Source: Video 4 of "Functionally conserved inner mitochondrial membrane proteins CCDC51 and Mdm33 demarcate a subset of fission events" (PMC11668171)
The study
The authors ask whether proteins inside mitochondria take part in shaping and dividing the organelle. They compare yeast Mdm33, an integral inner membrane protein, with human CCDC51, using depletion, overexpression and live imaging.

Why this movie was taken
It is one of two yeast example movies used to follow Mdm33 at its normal expression level in living cells. A wild-type Saccharomyces cerevisiae cell (W303 background), growing exponentially in glucose medium on an agarose pad, expresses GFP-Mdm33 from its own chromosomal locus (green) and mito-dsRed, which labels the mitochondrial matrix (magenta). One panel, two colours merged; the cell outline is not marked. Spinning disk confocal, shown as a single plane. There are 23 frames, about 5 s apart, with a printed clock running from 0 to 114 s. Scale bar 3 µm. No drug or other treatment is mentioned.

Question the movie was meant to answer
How is Mdm33 distributed along mitochondria over time, and does its distribution have any relation, in place or time, to mitochondrial division?

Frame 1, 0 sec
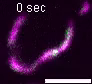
In budding yeast, mitochondria form tubules beneath the cell cortex, and their connectivity reflects a balance of fission and fusion. Other work shows that Dnm1, recruited to the outer membrane by Fis1 and Mdv1, constricts and cuts tubules, often where the ER wraps them (PMC3654481), while Fzo1 and Mgm1 fuse them. How the inner membrane and matrix are divided at the same time is less clear. Mdm33 spans the inner membrane; earlier work found that losing it gives large ring-like or hollow mitochondria and that excess fragments them (PMC4680886). Here GFP-Mdm33, at its native level, can be compared with the matrix marker mito-dsRed to ask whether Mdm33 gathers where a tubule later divides.

At the start, the mitochondria follow a curve, probably the cortex of this cell. Mdm33 is unevenly distributed: one strong focus lies midway along the long arm, beside a slightly narrower stretch of matrix, with a second enrichment near that arm's visible end and weaker signal elsewhere. Beyond that end, across a gap without matrix signal, lies another mitochondrial segment. Matrix signal also thins at the bend and nearly disappears between the two segments on the opposite side. Any of these could be a constriction, a completed division, or tubule leaving the single focal plane; one frame cannot tell. The focus alone does not yet show that division is under way.

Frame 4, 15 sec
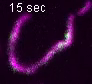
The mitochondrion stays in one piece along its long arm while it bends, and Mdm33 rearranges without a division. The arm, gently curved at first, has folded into a sharp elbow, probably pulled by actin-dependent transport or held at cortical anchors, neither of which is labelled. A slim matrix stretch between the two Mdm33 enrichments is still visible at 5 and 10 s, then fills out by 15 s, so that narrowing did not lead to a cut here.

Mdm33 now forms two enrichments flanking the elbow, about 0.8 µm apart along the tubule compared with about 1.6 µm at first. The one beyond the elbow has become compact, while the other has dimmed and broadened. Either Mdm33 assemblies drift within the inner membrane or they disperse and regather; at 5 s intervals their identity is uncertain.

Matrix signal returns in two former gaps. On the opposite side it bridges the near-gap, and beyond the arm's visible end a faint link to the neighbouring segment appears by 10 s and is still very weak at 15 s. Tubule returning to focus explains both most simply, so these were probably not completed divisions and the arm's end may not be a true end, though fusion cannot be excluded.

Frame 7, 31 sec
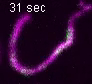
Mdm33 keeps regrouping within a mitochondrion that still does not divide. The two enrichments flanking the elbow come together into one strong patch by 20 s. Mdm33 then spreads along the arm, and by 31 s it again forms two weaker enrichments, farther apart than at 15 s. Such gathering and dispersal within seconds fits mobile assemblies in a continuous inner membrane, although movement through the single focal plane could contribute. Matrix signal stays continuous through the patch and afterwards, so a strong Mdm33 accumulation does not by itself lead to a prompt cut. Mdm33 lying slightly to one side of the matrix may only mean that the tubule moved between the two exposures.

The converse holds farther down the arm, toward the lower bend. Matrix there has been thin since the start, with little Mdm33, and it fills by 31 s without a cut, so a long-lasting thin stretch need not be a division site either; part of it may have been tubule tilting out of focus.

Beyond the elbow, the faint matrix link strengthens and by 31 s clearly joins the arm to the neighbouring segment, where a three-way branch comes into view. This fits a connected network that was partly out of focus better than a new fusion.

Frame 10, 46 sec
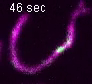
Mdm33 concentrates at one site on the arm, and the mitochondrion has not divided there. The enrichment just before the elbow holds nearly the same position from 31 s, is drawn out toward the elbow at 41 s, and by 46 s is a compact focus, with the sharpest rise in the last 5 s. Matrix signal does not brighten with it, so local accumulation explains this better than tubule moving into focus. The other enrichment, beyond the elbow until 36 s, spreads out at 41 s and has regathered at the bend by 46 s about as bright as before. It has therefore not been used up to build the arm focus; Mdm33 may come from several stretches, but the movie cannot trace molecules. Mdm33 has predicted coiled coils facing the matrix (PMC4680886); contacts between them could probably drive such clustering.

Matrix seems slightly weak under the focus and the tubule slightly slim on its elbow side, possibly an early constriction, yet the dip is no deeper than ordinary unevenness along this arm and there is no gap. Matrix thins more clearly farther down the arm, where Mdm33 is weak. The tubule beyond the elbow stays joined to its neighbour and its three-way branch.

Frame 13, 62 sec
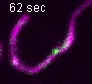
Mdm33 holds a focus on the arm next to the elbow, and a waist has formed in the matrix beside it, so this is now a better candidate for a constriction, though no division is visible. At 52 s the focus is intense and mito-dsRed beneath it falls to roughly 60% of the neighbouring tubule, with the lowest point at the focus or just on its side away from the elbow. The focus weakens at 57 s, as Mdm33 also gathers along the inner side of the elbow, then sharpens again by 62 s, slightly farther from the elbow. The waist is present in all three frames, slim and faint but still continuous.

Mdm33 assemblies may be drawing the inner membrane together and displacing matrix, or they may gather where the tubule is already narrow; this movie cannot separate cause from response. Tubule motion between exposures could exaggerate the sideways offset at 62 s.

A second narrowing, farther down the arm and poor in Mdm33, deepens from 46 to 52 s to a similar degree and fills by 57 s, so a brief thinning need not end in a cut. The tubule beyond the elbow stays connected as it straightens, and its branch drops out of view.

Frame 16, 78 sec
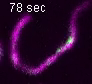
Most Mdm33 shifts from its long-held site to the elbow, while the waist beside that site persists and then deepens; the mitochondrion still has not divided. By 67 s the focus has softened and matrix again fills the tubule beneath it, so matrix was not permanently cleared from under Mdm33. The slim stretch just beyond the focus, away from the elbow, eases but does not fill out: at 67 and 72 s matrix there is still about a fifth below both neighbours. Mdm33 tightens again at 72 s over filled matrix. Within the next 5 s the stronger enrichment is on the elbow's inner side, leaving a smaller one behind. Part of the assembly may have moved through the inner membrane, or Mdm33 may have dispersed and regathered there.

As Mdm33 at the site roughly halves, at 78 s, the waist deepens to nearly two fifths below its neighbours, though matrix continues through it. A tighter waist therefore does not simply follow more Mdm33; if Mdm33 helps to make it, the waist can outlast most of the assembly. In other yeast work, nucleoids, tracked through an inner membrane protein, also split and regather beside future division sites (PMC3654481), so Mdm33 could be following such matrix contents; they are not labelled here.

Matrix also fades along the lower bend, where Mdm33 is weak; this probably reflects the tubule dipping out of the focal plane.

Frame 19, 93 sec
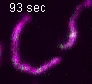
The mitochondrion now divides at the waist, beside the smaller Mdm33 enrichment left on the arm. At 83 s the strong elbow focus has dispersed, Mdm33 forms a diffuse patch at the smaller site, and the matrix just beyond that patch is pinched to a faint link. By 88 s the link is gone. The two ends then move apart, from about 0.3 µm to 0.7 µm at 93 s, the elbow-side end swinging away, perhaps because tension along the tubule was released. Both ends are visible and move independently, so scission of both membranes is far likelier than loss of focus. The outer membrane, Dnm1 and the intermembrane-space protein Atg44, which other work finds is needed to complete Dnm1-driven division (PMC11423663), are unlabelled.

Mdm33 marks mainly the new elbow-side end, with a trace at the other at 88 s. It looks much weaker there at 93 s, but matrix in the same end dims by nearly half, so much of this is probably the end leaving the focal plane; relative to matrix, Mdm33 still marks that end. Another focus forms just past the elbow.

Mdm33 was strongest at this site until 72 s and about half as strong when the tubule pinched and separated. That fits preparing the inner membrane for division better than a peak at the moment of cutting, but this is one event, and Mdm33 could also mark a site chosen by something else.

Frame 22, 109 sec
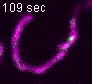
The two mitochondria made by the cut stay separate, then swing back into contact. The gap is widest around 98 s, at about 0.8 µm, narrows by 104 s as the ends approach each other, and closes at 109 s, with the ends meeting slightly side by side. Separation over several frames, with both ends bright at 98 and 104 s, strengthens the case for a true division. The contact could be the start of refusion, which in yeast needs Fzo1 and Mgm1. A dimmer seam remains between the matrices, but it is no fainter than the still-continuous waist was before the cut, and two tubules lying closer than the resolution limit would look the same. One frame therefore cannot separate touching from fusion; nothing here shows matrix mixing.

Mdm33 is enriched relative to matrix at the elbow-side end at 98 s, where matrix has brightened again, and at 104 s, when it also extends back along that segment's inner side, with a little at the opposite end. By 109 s that end has lost its excess and Mdm33 forms a compact focus set back from the contact. Mdm33 thus stays at one new end for roughly 15 s and then keeps regrouping, and this new focus has no cut beside it.

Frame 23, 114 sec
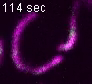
The two daughter mitochondria part again, so their contact at 109 s did not become a lasting fusion. A matrix-free gap reopens within 5 s as the long arm's end draws back and the elbow-side end curls away from it. They probably only touched or lay side by side below the resolution limit; a fusion followed by a second cut is less likely, because both would have to fit between the clear gaps at 104 s and 114 s. Their independent movement supports scission of both membranes between 83 and 88 s.

Mdm33 has also dispersed from the compact focus at 109 s into a broad, weaker band along the elbow-side segment, thinning toward its very tip, with little at the other new end. It therefore does not stay as a cap on divided ends.

Over the whole movie, Mdm33 gathered repeatedly near the eventual division site, a waist lay beside it from 52 s, and some Mdm33 was present at the cut, but several foci had no cut beside them. Total GFP signal fell by nearly half while matrix signal held steady, probably bleaching, so late foci look weaker than they were. This fits a role in preparing or assisting inner membrane division, without showing that Mdm33 causes it.

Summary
Yeast mitochondria are dynamic tubules whose two membranes must both be cut at division. Other work shows that Dnm1 cuts from outside; how the inner membrane takes part is less clear. Here Mdm33, an inner membrane protein, is unevenly spread along a tubule and regroups within seconds. Its foci flank a new elbow at 15 s, merge at 20 s and spread again by 31 s. A compact focus forms on the arm by 46 s and is held, with fluctuations, until 72 s. At 52 s matrix drops under and beside it. Matrix under the focus later refills, but a waist beside it eases without disappearing. At 78 s most Mdm33 has shifted to the elbow, leaving a smaller enrichment on the arm, and the waist deepens. It pinches at 83 s and separates by 88 s. The two daughters move up to about 0.8 µm apart, touch at 109 s and part again by 114 s. Mdm33 stays enriched at the elbow-side end until about 104 s, then regroups along that segment.

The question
The movie answers this partly. It shows clearly that native-level Mdm33 forms changing foci along the tubule rather than an even coat. It also supports a relation in place: Mdm33 is concentrated beside the future cut from 46 to 72 s, some is beside the pinch at 83 s, and it marks mainly one new end at 88–104 s. The relation in time is closer than a single early peak. The site keeps about a third of the tubule's Mdm33 until 72 s and about a fifth from 78 s, and the cut follows 11–16 s after the last strong focus. Probable bleaching makes late foci look weaker, but the shares allow for it. Still, other foci, such as those at 20 s and 109 s, have no cut beside them, and matrix thinned lower on the arm with little Mdm33 and no cut. The study's other yeast example looks similar: a tight focus at about 21–34 s, a thin link beside dispersing Mdm33 at 38–43 s, then a matrix gap. Single planes without Dnm1 or outer membrane markers cannot show whether Mdm33 drives constriction, prepares the site or gathers at already narrow places.

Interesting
First, a matrix waist lies just beside the Mdm33 focus from 52 s until the cut, easing at 62–72 s and deepening at 78 s as most Mdm33 leaves. One long-lived constriction fits better than several failed attempts, and Mdm33 may be needed less once it is set. Its 31–36 s duration falls within the 15–60 s reported for ERMES-marked constrictions in wild-type yeast (PMC3654481). Confidence is moderate, because focus and motion between exposures affect the depth. Simultaneous two-colour super-resolution imaging with an outer membrane marker, with and without Dnm1, would test this.

Second, the waist and cut lie a few tenths of a micrometre to one side of the Mdm33 peak, and Mdm33 stays mainly with the elbow-side daughter. Scission may occur at the edge of an Mdm33 assembly rather than through its middle. ERMES foci also go to one tip, and nucleoids lie beside division sites (PMC3654481), so Mdm33 could be following either. The asymmetry is clear here, but its generality is unknown. Scoring both ends over many divisions, with Dnm1, ERMES and nucleoids labelled, would test it.

Third, the tubule folds into an elbow by 15 s and later divides nearby, and the ends spring apart. Bending or tension may help choose the site or complete the cut. This is a guess from one event; actin-driven motion could explain the recoil. Brief actin disruption, or imaging cortical anchors and ER contacts, could separate these possibilities.

